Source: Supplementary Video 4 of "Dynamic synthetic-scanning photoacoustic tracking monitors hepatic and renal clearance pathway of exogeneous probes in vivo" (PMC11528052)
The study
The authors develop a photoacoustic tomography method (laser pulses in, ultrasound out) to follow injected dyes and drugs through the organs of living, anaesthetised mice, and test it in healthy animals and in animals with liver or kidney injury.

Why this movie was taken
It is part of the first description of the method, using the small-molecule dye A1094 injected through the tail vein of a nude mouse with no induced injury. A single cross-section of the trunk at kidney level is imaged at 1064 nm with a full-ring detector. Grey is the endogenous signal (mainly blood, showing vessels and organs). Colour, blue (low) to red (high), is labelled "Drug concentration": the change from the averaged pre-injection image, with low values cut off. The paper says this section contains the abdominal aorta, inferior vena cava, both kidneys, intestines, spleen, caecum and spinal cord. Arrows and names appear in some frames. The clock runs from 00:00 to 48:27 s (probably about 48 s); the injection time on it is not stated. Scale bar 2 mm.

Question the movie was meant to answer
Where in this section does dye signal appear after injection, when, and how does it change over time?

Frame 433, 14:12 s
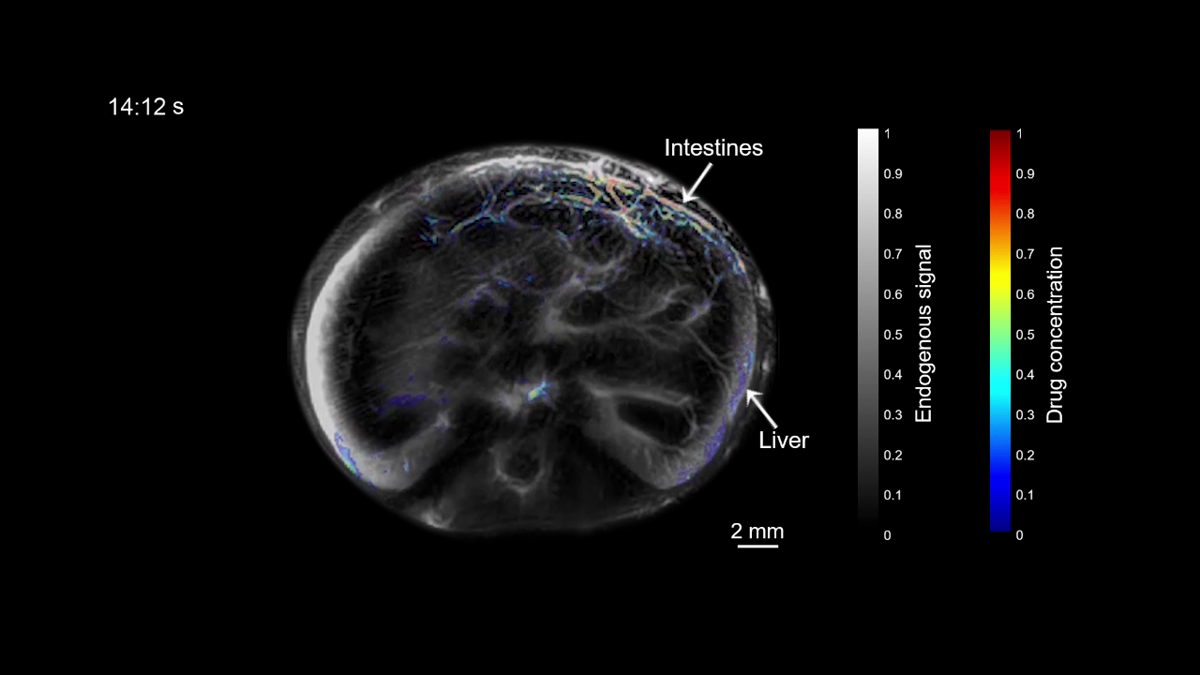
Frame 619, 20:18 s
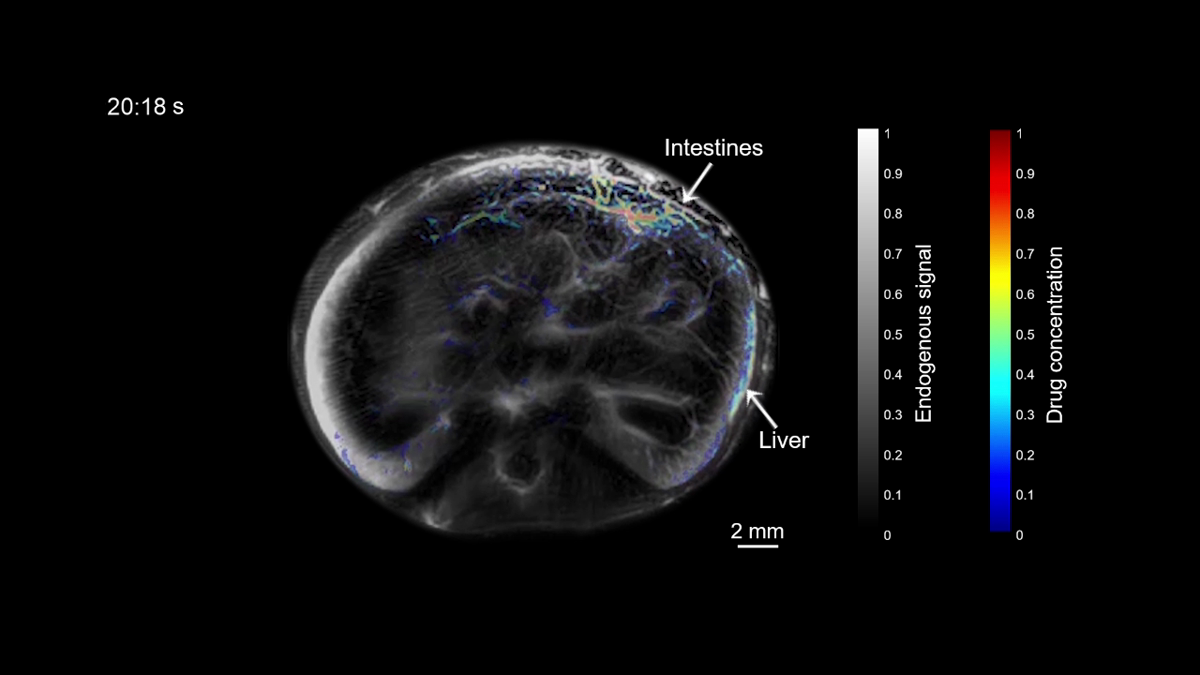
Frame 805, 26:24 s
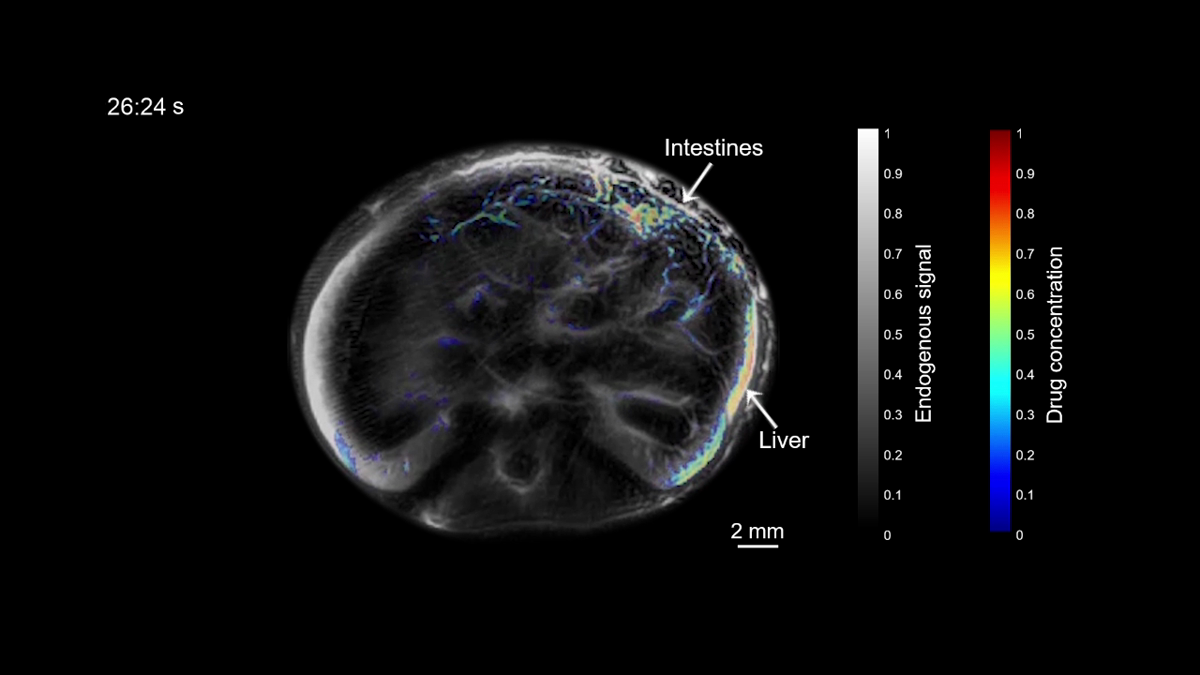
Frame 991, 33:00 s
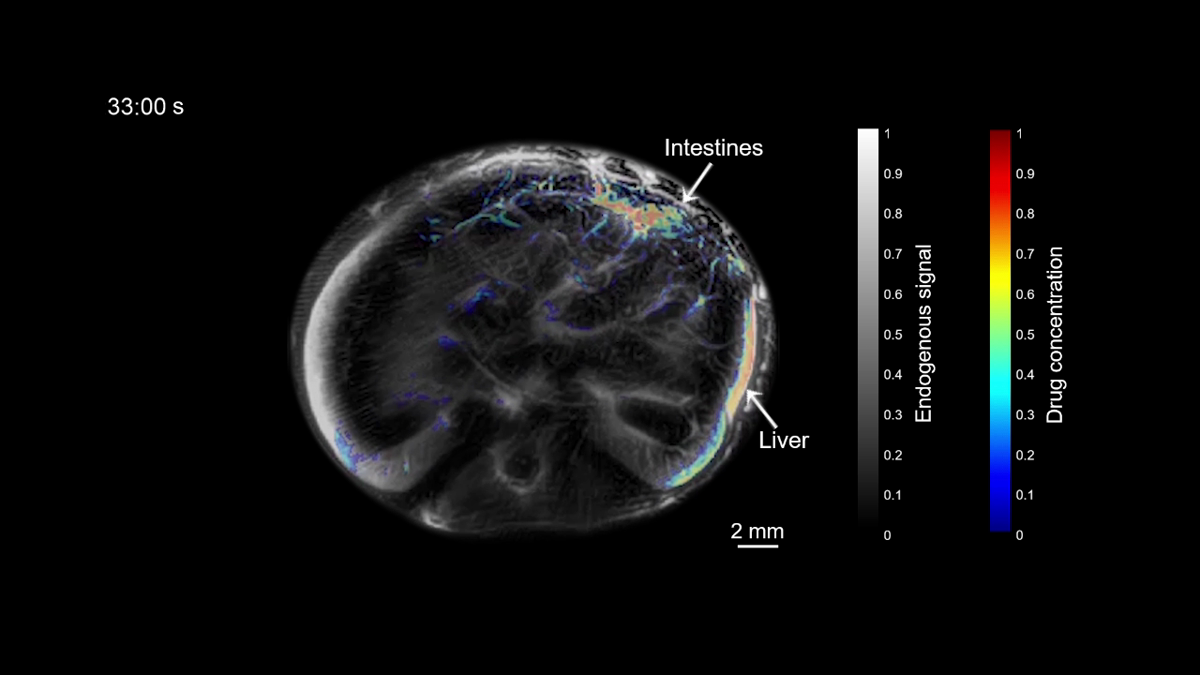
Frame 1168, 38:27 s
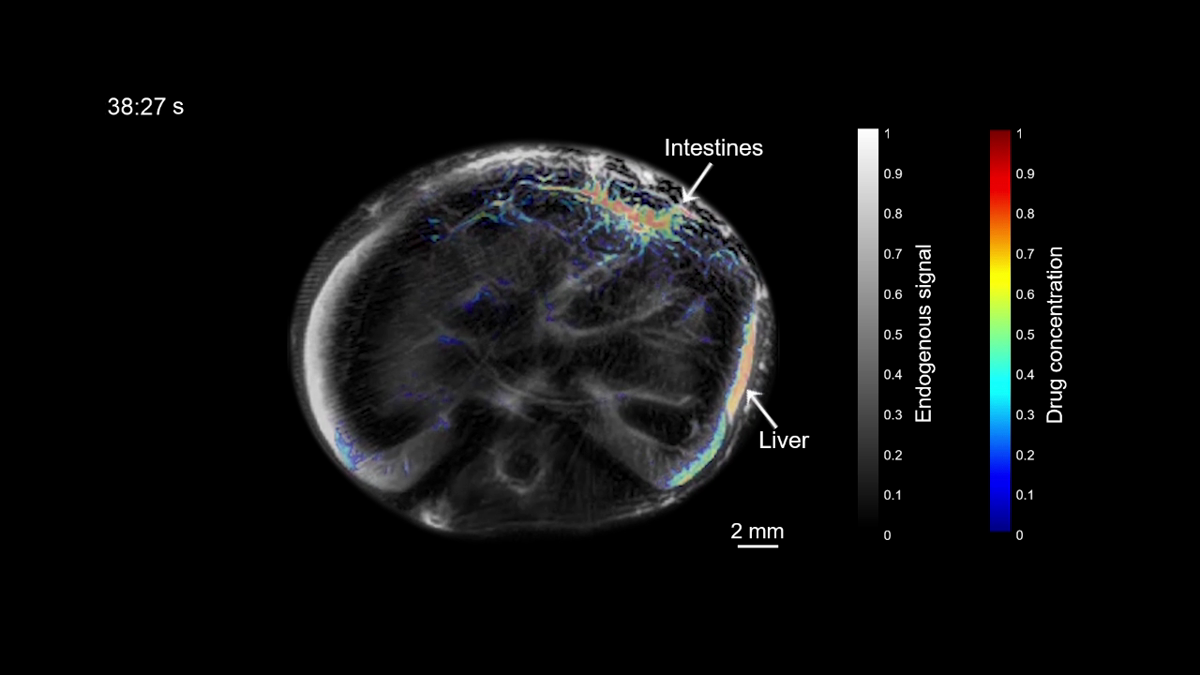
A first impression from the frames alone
The liver strip keeps strengthening after the great vessel loses visible dye. The frames show the strip becoming continuous from about 14.4 s. The labelled vessel falls below the cutoff near 18 s, yet the strip climbs to a high, uneven plateau from about 28 s and keeps it to the end, through many breaths. Blood volume alone should decline with blood dye once sinusoids are filled, so a gain of this delay suggests portal delivery after gut transit, binding in the space of Disse, or early uptake by hepatocytes or Kupffer cells. Signal per molecule could also rise if the dye binds protein or aggregates. Slow sliding of a thin lobe through the section, or changed light on this flank, could mimic part of it.

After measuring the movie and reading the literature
Liver dye signal outlasts the aortic dye flash
In one mouse movie, the thin liver edge brightens unevenly and stays bright after the brief dye flash in the aorta has faded; the paper already plots this order of events, and the aorta still looks brighter than before injection after its colour has gone, so the blood was probably not free of dye.

In the one kidney-level movie, the liver edge stays bright after the aortic flash has gone. Decoding the colour scale, the aorta appears just after 5 s, peaks at 6-8 s and is below the cutoff from about 18 s. The strip lights at frame 433 (14.4 s), reaches half plateau at 24.4 s and 90% at 27.5 s, and creeps upward to the end. "Keeps strengthening" is too smooth: the strip surges near 17 s, collapses by frame 544, and climbs again at 24-28 s.

What cannot be tested comes first. There is no intravascular dye, second wavelength, histology or out-of-plane motion measure, so cause and compartment stay open.

Two checks change the meaning. First, the whole right flank brightens: never-coloured tissue has a late-to-early ratio of about 0.9 on the left and 2.0 on the right. I therefore matched frames on right-skin brightness. The strip still roughly doubles from before 24 s to after 28 s, in three of three thirds, while the adjacent right-kidney rim barely changes (0.23 to 0.27). So flank brightening may inflate the rise but does not account for it. Matched early frames are few, and a lobe sliding into the slice would pass this test.

Second, loss of aortic colour is not loss of dye. After colour has gone, the aorta is still 1.2-1.5 times its pre-injection brightness relative to the spine; this rests on the spine as reference. In Video 3, same dye in a liver section, portal vein and vena cava hold colour near 0.7-0.8 to 55 s while the aorta falls to about 0.25. The aorta and vena cava should converge in mixed blood, so these colours are not calibrated concentrations. The threshold is 20% of maximum. The liver rise itself repeats in this movie, one of one, with skin dimming.

The best account is ordinary physiology: a brief arterial bolus, slower sinusoidal and portal filling, and retention, made jagged by flank brightening and probably lobe motion. Binding, hepatocyte or Kupffer uptake and aggregation cannot be separated; A1094 aggregation raises absorption in a carrier, but that is untested here.

The source paper plots the central result: Fig. 1j-l gives aortic, whole-liver and portal curves, with Tmax 5.4, 37.6 and 41.3 s. Its aortic curve returns to about zero and its liver curve declines after its peak, both at odds with parts of my reading. Earlier ICG work showed the liver rise. What remains is a caution about this movie.

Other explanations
1. Light, gain or coupling change on the right flank as the main cause: about 0.1.
For: uncoloured right tissue rises in similar steps, graded left to right.
Against: the strip doubles at matched skin brightness and the right kidney rim does not; right skin does not fit a pure gain (slope 1.44, intercept +24); Video 3 has the rise with dimming skin. Dye in skin or spill from bright liver could also brighten the skin; left skin does not rise.

2. Thin lobe sliding through the slice as the main cause: about 0.2. It probably causes the 17 s surge and the swings of the upper third.
For: the surge reverses in about 1 s; the right-kidney rim fluctuates with the strip (detrended r 0.45). It could survive the matched-brightness test.
Against: body edges move by 3 px or less, and centre, spine and right blocks by under 1 px in plane; Video 3 repeats the rise. Out-of-plane motion is untested. The ventral block moved up to 5 px with poor correlation.

3. Uptake or binding (space of Disse, hepatocytes, Kupffer cells) as the dominant cause of the late gain: about 0.25, as a subset of the best account. Not distinguishable from blood filling here.

4. More signal per molecule by aggregation: about 0.05. A1094 absorbs more when aggregated in a carrier (PMC6469237); untested in this movie.

5. Display masking. Organ-shaped colour edges and a jump at the label change make the 14.4 s onset unsafe; they do not explain the later rise.

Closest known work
PMC11528052 (source, opened) is the nearest. Same: same dye; liver enhancement outlasts the aortic peak and is plotted with portal vein. Differs: whole liver in another section, declining after its peak, whereas this strip creeps up to 49 s. Left as new: only the strip's own time course and a caution about right-flank brightening in this movie.

PMC3266258 (opened). Same: mouse optoacoustic sections; liver signal rises during and after intravenous ICG, with breathing oscillations; circulation half-life 92 s. Differs: ICG at 800 nm, no aorta and liver compared in one slice.

PMC6469237 (opened). Same: dye A1094; absorption rises on aggregation in a protein carrier. Differs: glioma imaging; no liver time course in the passages read.

PMC8682902 (not opened; listed): ICG liver function in healthy rats.

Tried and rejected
Mean RGB as intensity was rejected because blue overlay darkens pixels; hue decoding was used. Flank brightening as the sole cause: came out against, by matching frames on right-skin brightness, although few early frames are available at high brightness. In-plane drift: small in edges, centre, spine and right blocks; larger in the ventral block, and up to 1.6 px in the left block. Pure multiplicative gain did not fit right skin. Breath-scale coupling of strip and right skin was weak, 0.2-0.35 detrended. Near-identical adjacent kept frames: 87 of 489, so sampling is coarser than the frame count. Aorta early grey (5-9 s) may include the white label arrow, so only later bins were used. A check failed for memory and was rerun as; the Video 3 part of a check failed and was rerun as a check.

